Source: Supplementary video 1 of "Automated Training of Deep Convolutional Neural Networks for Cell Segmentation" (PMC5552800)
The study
The authors train a neural network to find cells in unstained bright-field images. The training labels are made automatically from nuclear and cytoplasmic fluorescent stains added only after the time-lapse ends; the network is then run on the earlier, unstained images.

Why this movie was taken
It is one of two sample videos for judging the segmentation by eye over time. Human lung carcinoma cells (called H299 in the paper) were seeded at low density in a glass-bottom 96-well plate, with no drug treatment described, and filmed with a 10x objective. Grey is bright-field; green lines are the computer's cell outlines, not a fluorescent marker. Single panel, one field. Images were recorded every 10 min overnight (17 h in total); the paper analyses the last 44 time points, which matches the 44 frames here. No clock or scale bar is visible in the first and last frames. Which of the three wells is shown is not stated.

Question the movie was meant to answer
How do the automatic outlines compare with the cells visible in bright-field, frame by frame?

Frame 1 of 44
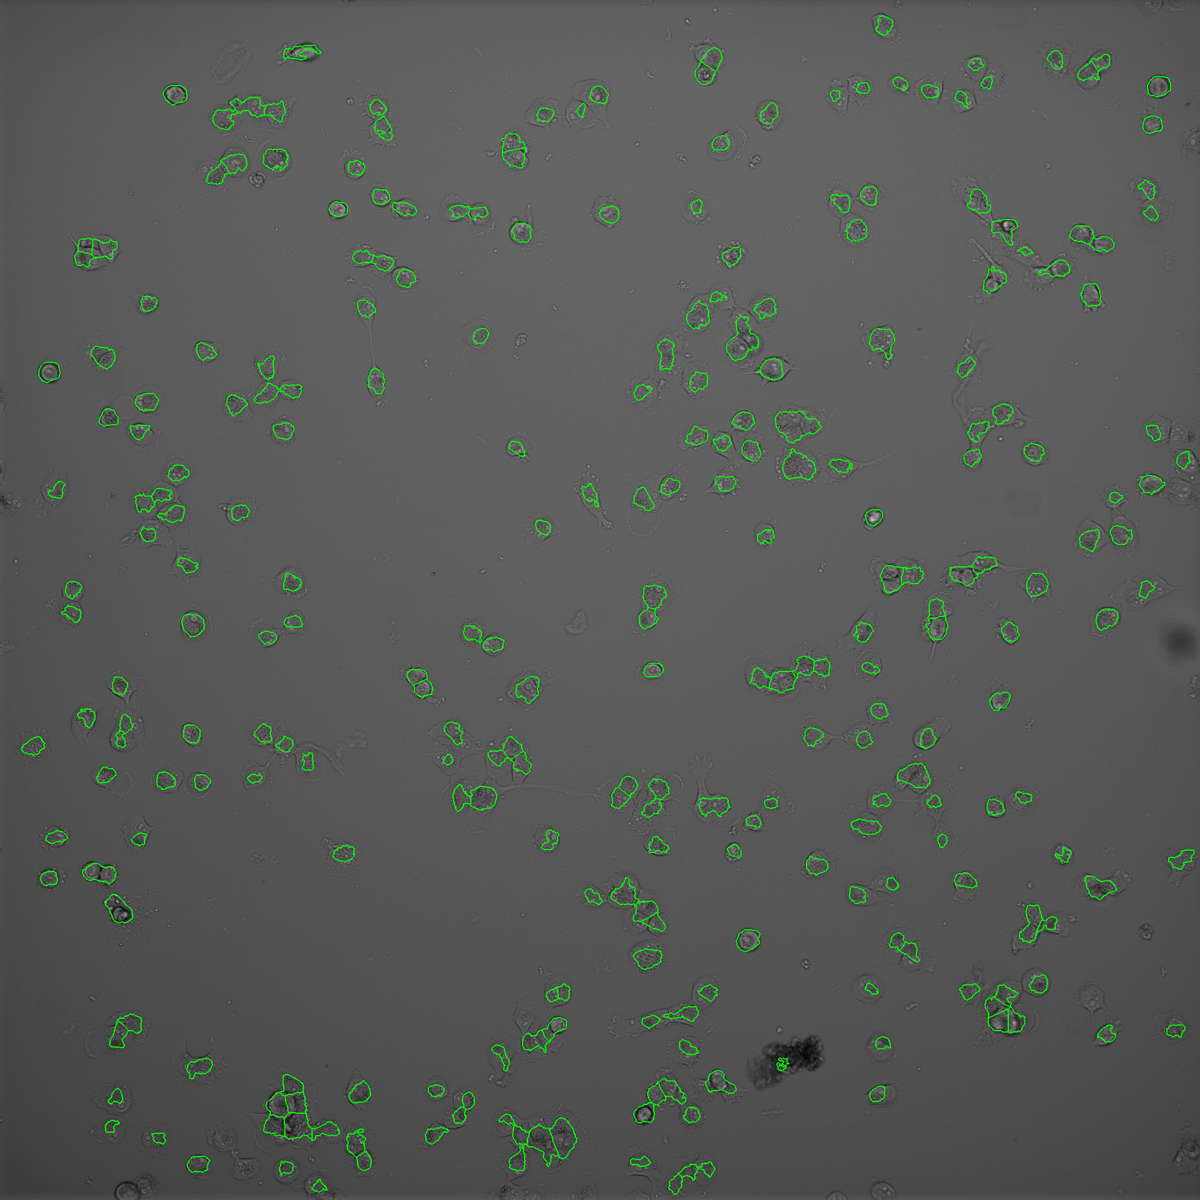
These lung carcinoma cells are attached to the glass and spread at low density, mostly as singles, pairs and small clumps with open substrate around them. The line is probably H1299, a motile non-small-cell lung cancer line. In such cells, actin polymerisation typically pushes out a thin lamella, integrin adhesions grip the glass, and myosin contraction pulls the rear forward; before division the cell loosens its adhesions and rounds up.

Nothing is fluorescent here: contrast comes from thickness and refractive index, so the body around the nucleus shows clearly while the lamellae are nearly invisible. Many outlines therefore enclose the cell body and leave out the faint skirts beyond it. Several cells carry long, thin processes, consistent with protrusions or trailing tails, though one frame cannot give direction. A few compact, strongly refractile cells could be mitotic, dying or weakly attached. The tight clumps may be sister cells or neighbours that settled together, and some of the borders drawn inside them are hard to verify.

The dark aggregate near the bottom is probably debris, yet part of it is outlined as a cell. The next seven hours or so, with no drug described, will test whether outlines follow cells as they move, change shape, touch and perhaps divide.

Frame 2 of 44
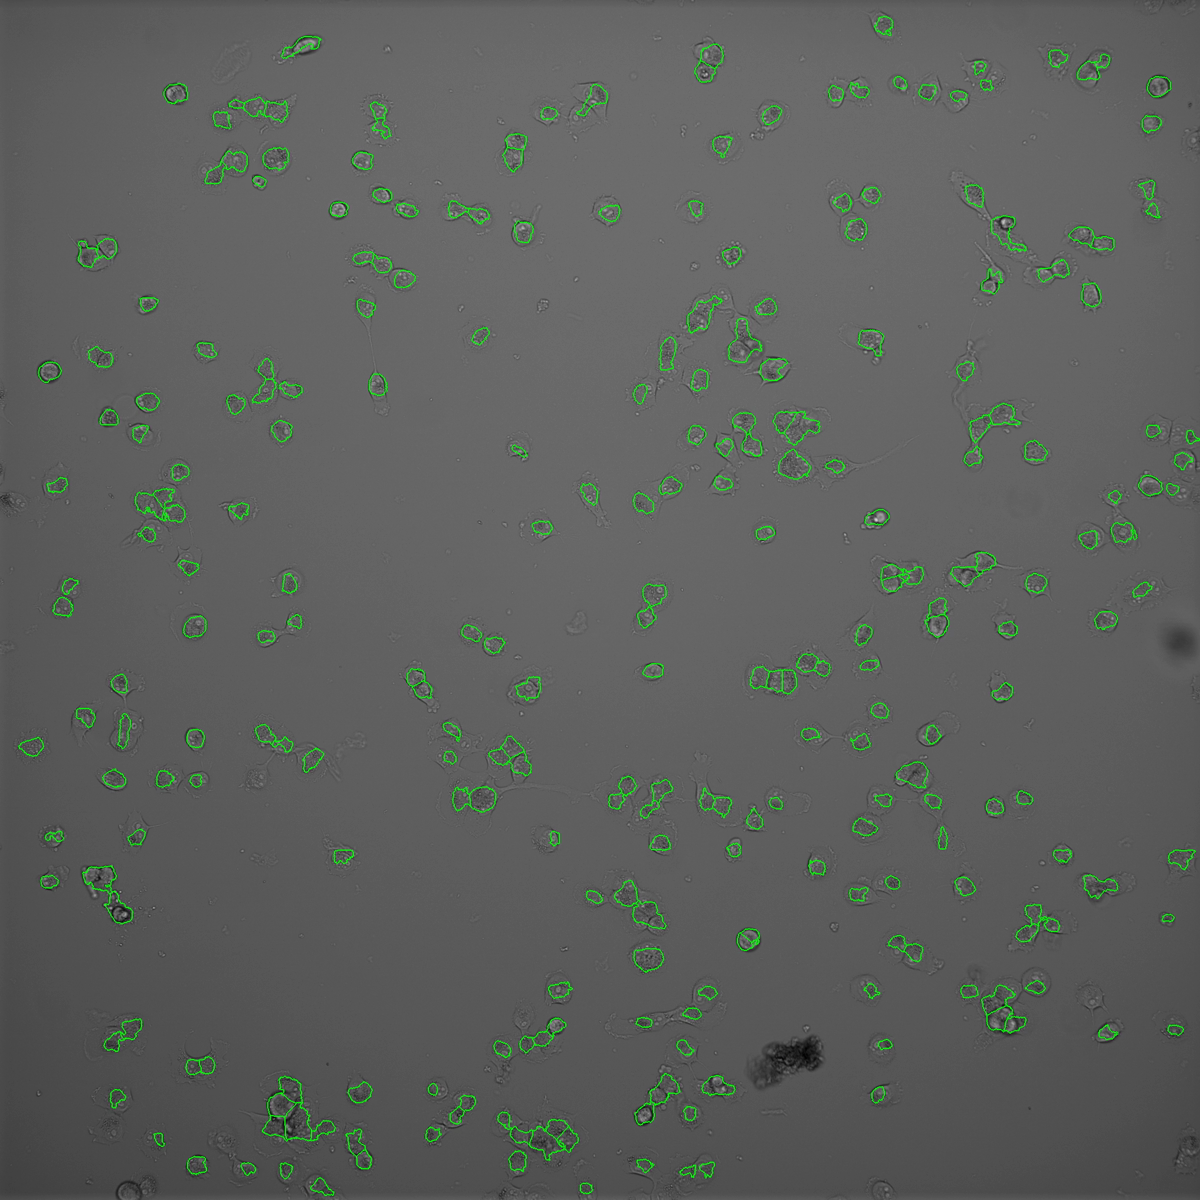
The cells are slowly reshaping and shifting on the glass: over about ten minutes most bodies move by less than their own diameter, and many neighbours stay together. This fits crawling limited by adhesion turnover, with thin lamellae extending and gripping before myosin contraction moves the thicker body. One cell right of centre shifts slightly away from its long thin process, so that process is probably a trailing tail; the long process from the pair left of centre persists.

The outlines change faster than the cells. Below centre, a round, refractile cell gains an internal dividing line, but its body remains a single disc without a visible furrow, so this is not evidence of cytokinesis, though it may be mitotic. Likewise, a pair of outlines lower down becomes one around a spread cell, without evidence of cell fusion. The aggregate loses its outline, supporting its identification as debris.

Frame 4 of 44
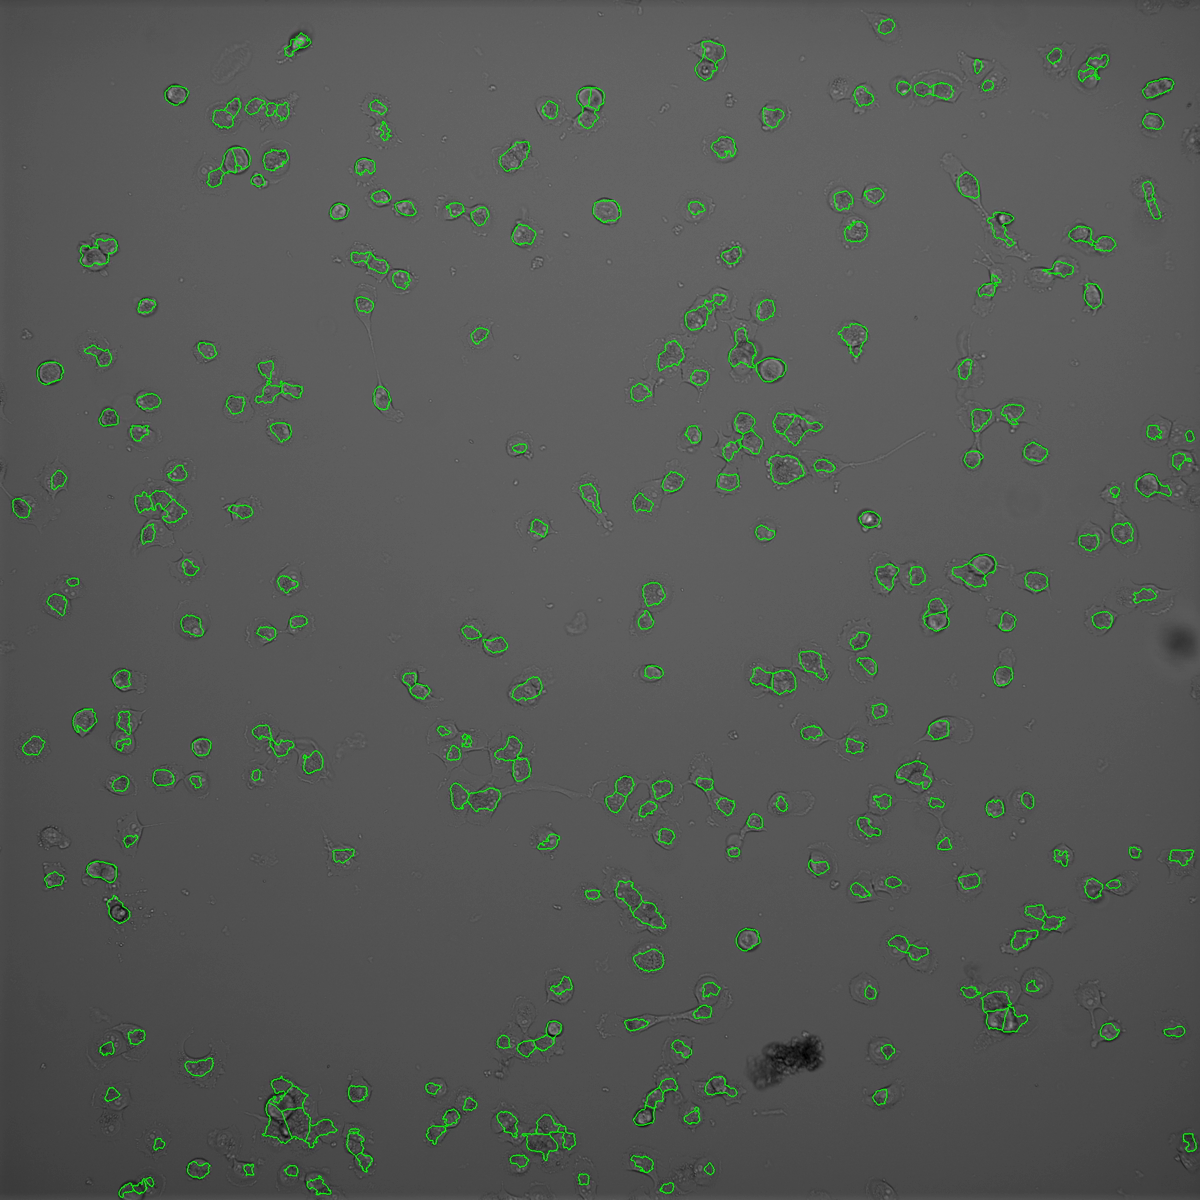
The cells keep crawling slowly over these 20 minutes, mostly without leaving their neighbours. The tailed cell right of centre gives the clearest direction: its body moves further from the tip of its long, thin process, which now trails well behind it. This strengthens the reading of that process as a tail, with the front advancing while old rear adhesions probably still hold.

Near the upper right edge, a compact, refractile round cell has become oblong. Anaphase elongation could produce this in a mitotic cell, but two separate daughters are not visible, and respreading or a changed outline remains possible. The round cell below centre loses its internal line while staying a single disc, so that line was not a division plane.

At the far left, a granular cell body remains although its outline disappears. Near the lower left, two outlines become one crescent beside a faint curved lamella. The computer has lost or merged outlines there; neither cell death nor fusion is shown.

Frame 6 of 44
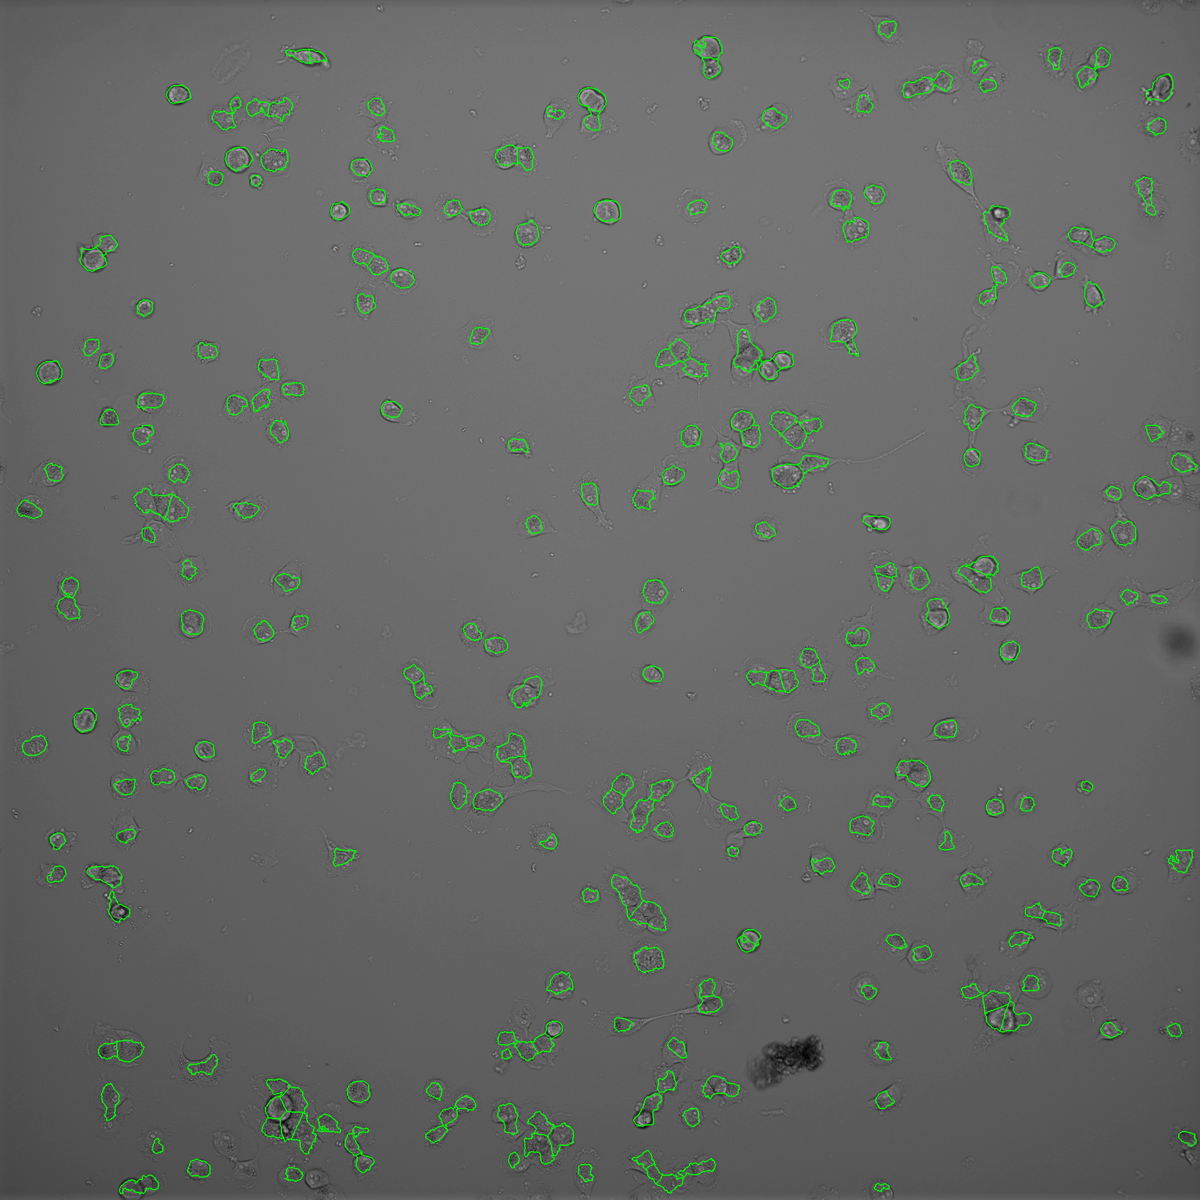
One cell in the cluster above and right of centre completes division. A single round, refractile body becomes two smaller, touching round cells within 20 minutes, with the pair clear only in the latest frame. This is the first convincing cytokinesis here: an actomyosin ring has probably pinched the mother in two. The daughters remain rounded and have not yet respread; whether a thin bridge still joins them cannot be resolved. A large round cell near top centre shows a faint band across its middle, possibly a metaphase plate, but it remains single.

The oblong cell near the upper right edge is now one compact body, weakening the anaphase reading.

The tailed cell has advanced to touch its large neighbour while its tail tip stays in place, supporting a rear adhesion that still holds. At the far left, the granular cell regains its outline, so its earlier loss was a detection gap. The round cell below centre again gains an internal line without visibly separating.

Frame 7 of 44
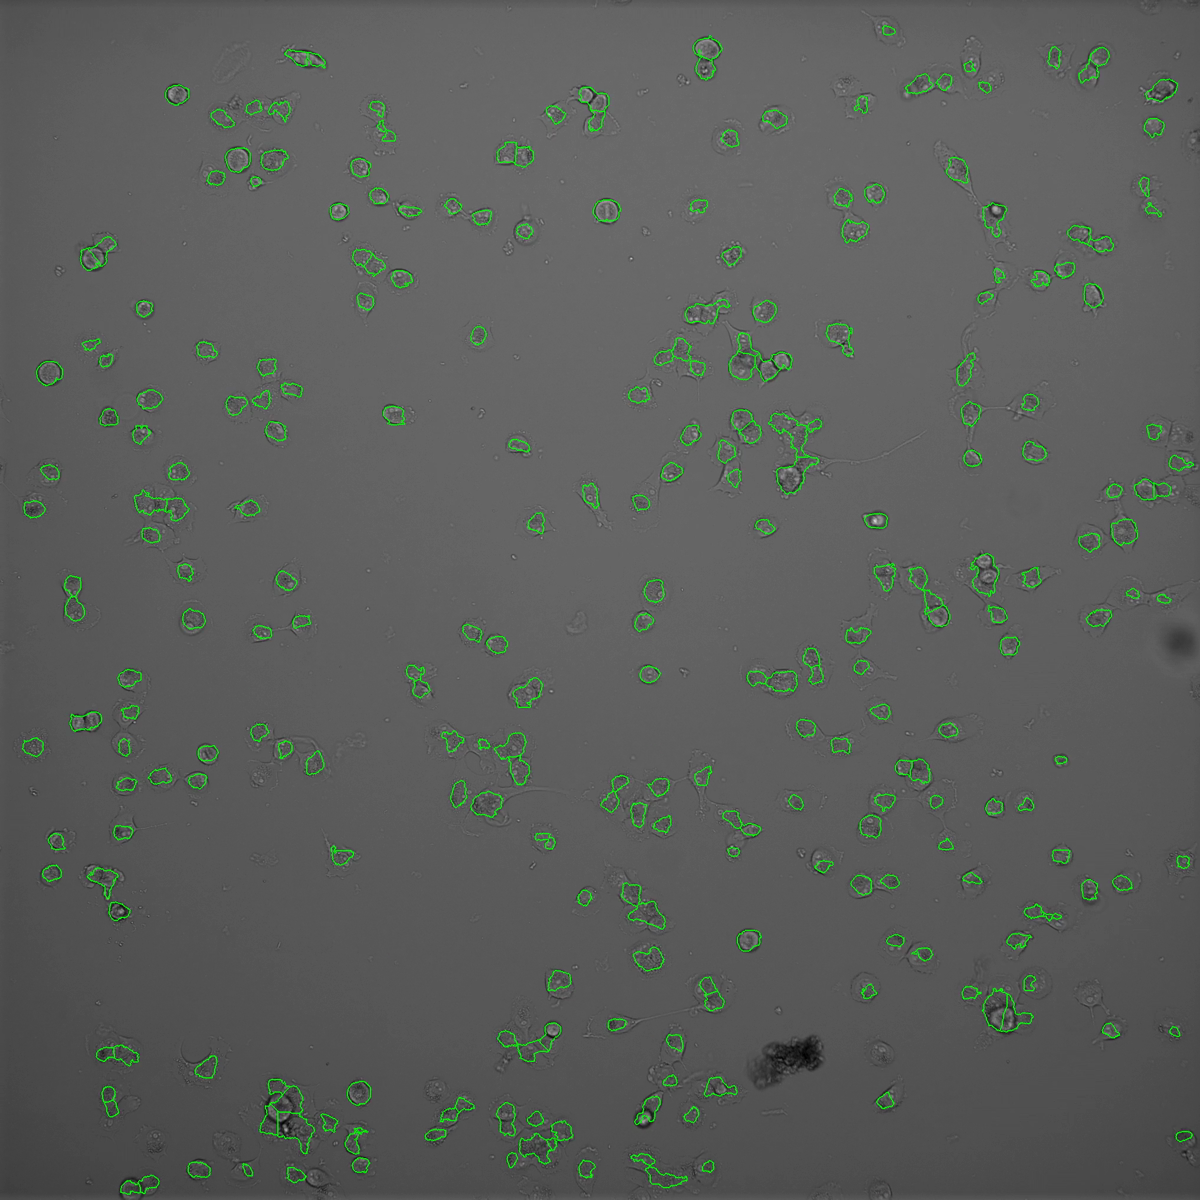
Mitosis is now visible at several stages in different cells, as expected in an unsynchronised population. The large round cell near top centre now shows a sharper, straight band across its middle while remaining circular, which strengthens the metaphase reading: chromosomes are probably aligned on the spindle. At the far left, a round cell has stretched into an oblong with two lobes within about ten minutes. That speed and shape fit anaphase elongation and early cytokinesis, though separation is not yet clear. Above it and nearer the top centre, a single refractile body has been replaced by two smaller touching ones, probably new daughters. The earlier daughter pair remains rounded, so its adhesions have not visibly re-formed.

The tailed cell still carries its long tail. The round cell below centre again loses its internal line without dividing. Many outlines shrink or vanish over spread cells whose bodies remain, including one right of the debris, so these are segmentation losses, perhaps aided by a small focus change.

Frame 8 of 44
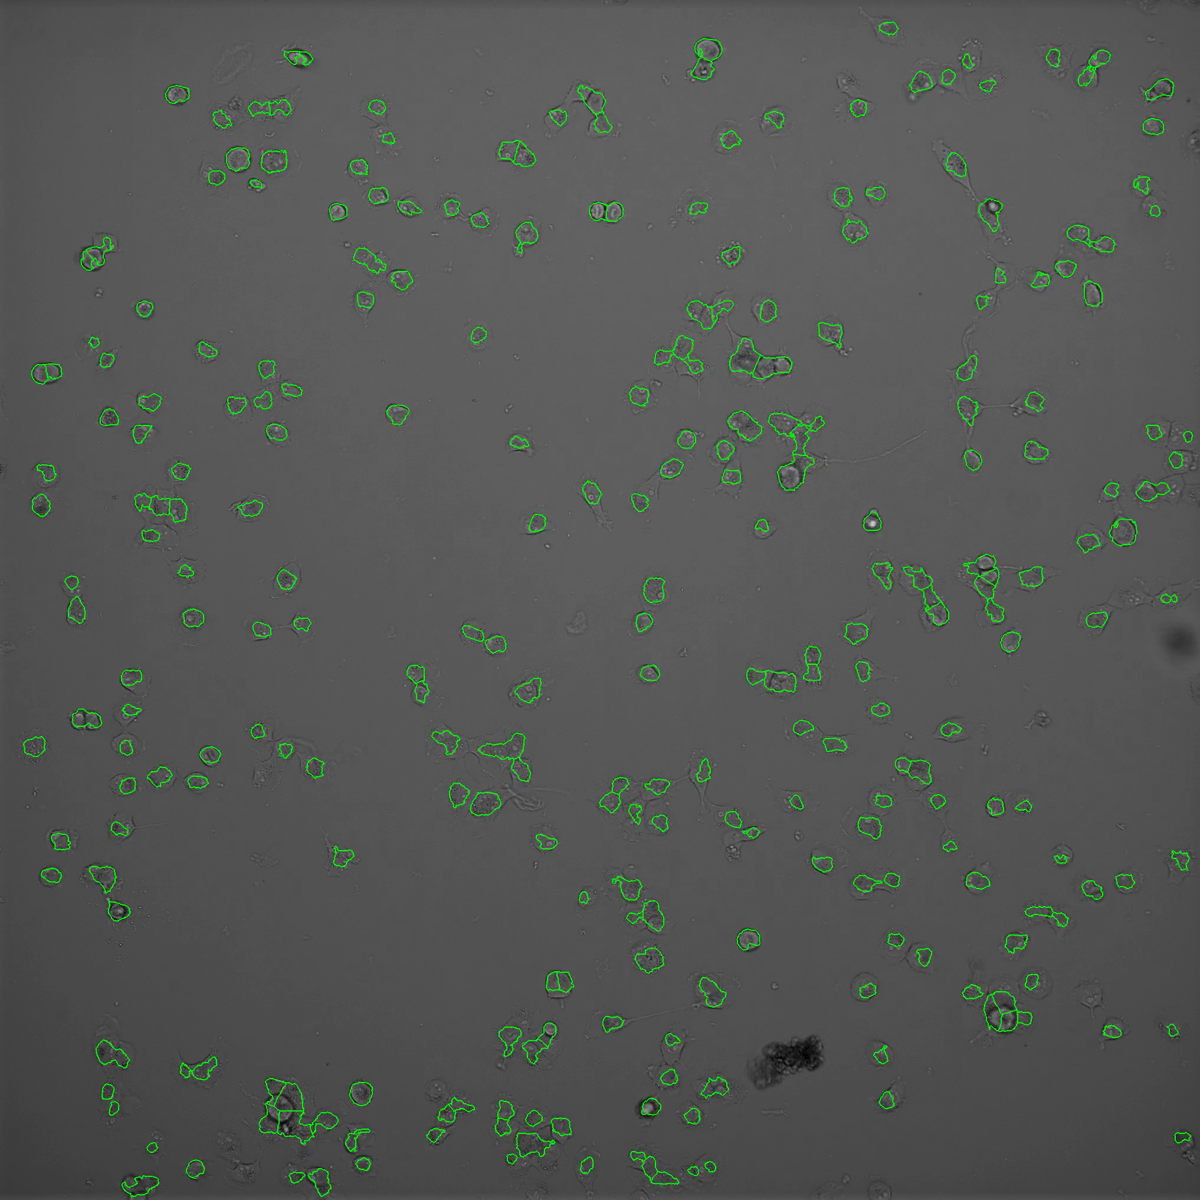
The large round cell near top centre has divided: within about ten minutes, its single banded disc has become two small round cells lying on either side of the former band. Separation at right angles to the band is what a metaphase plate predicts, so the earlier reading is now well supported. The spindle has probably pulled sister chromatids apart, followed by actomyosin constriction between them. A remaining intercellular bridge would not be resolved here.

The two-lobed cell at the lower far left now looks like a touching pair, supporting cytokinesis. Higher on the same side, a previously circular cell has elongated and gained a midline, probably entering late division; its outline alone would not establish that. By contrast, the new midline in the broader cell left of the debris has no clear furrow beneath it.

The tailed cell keeps its long attachment. The cell just right of the debris regains an outline, confirming that its loss was a detection gap.

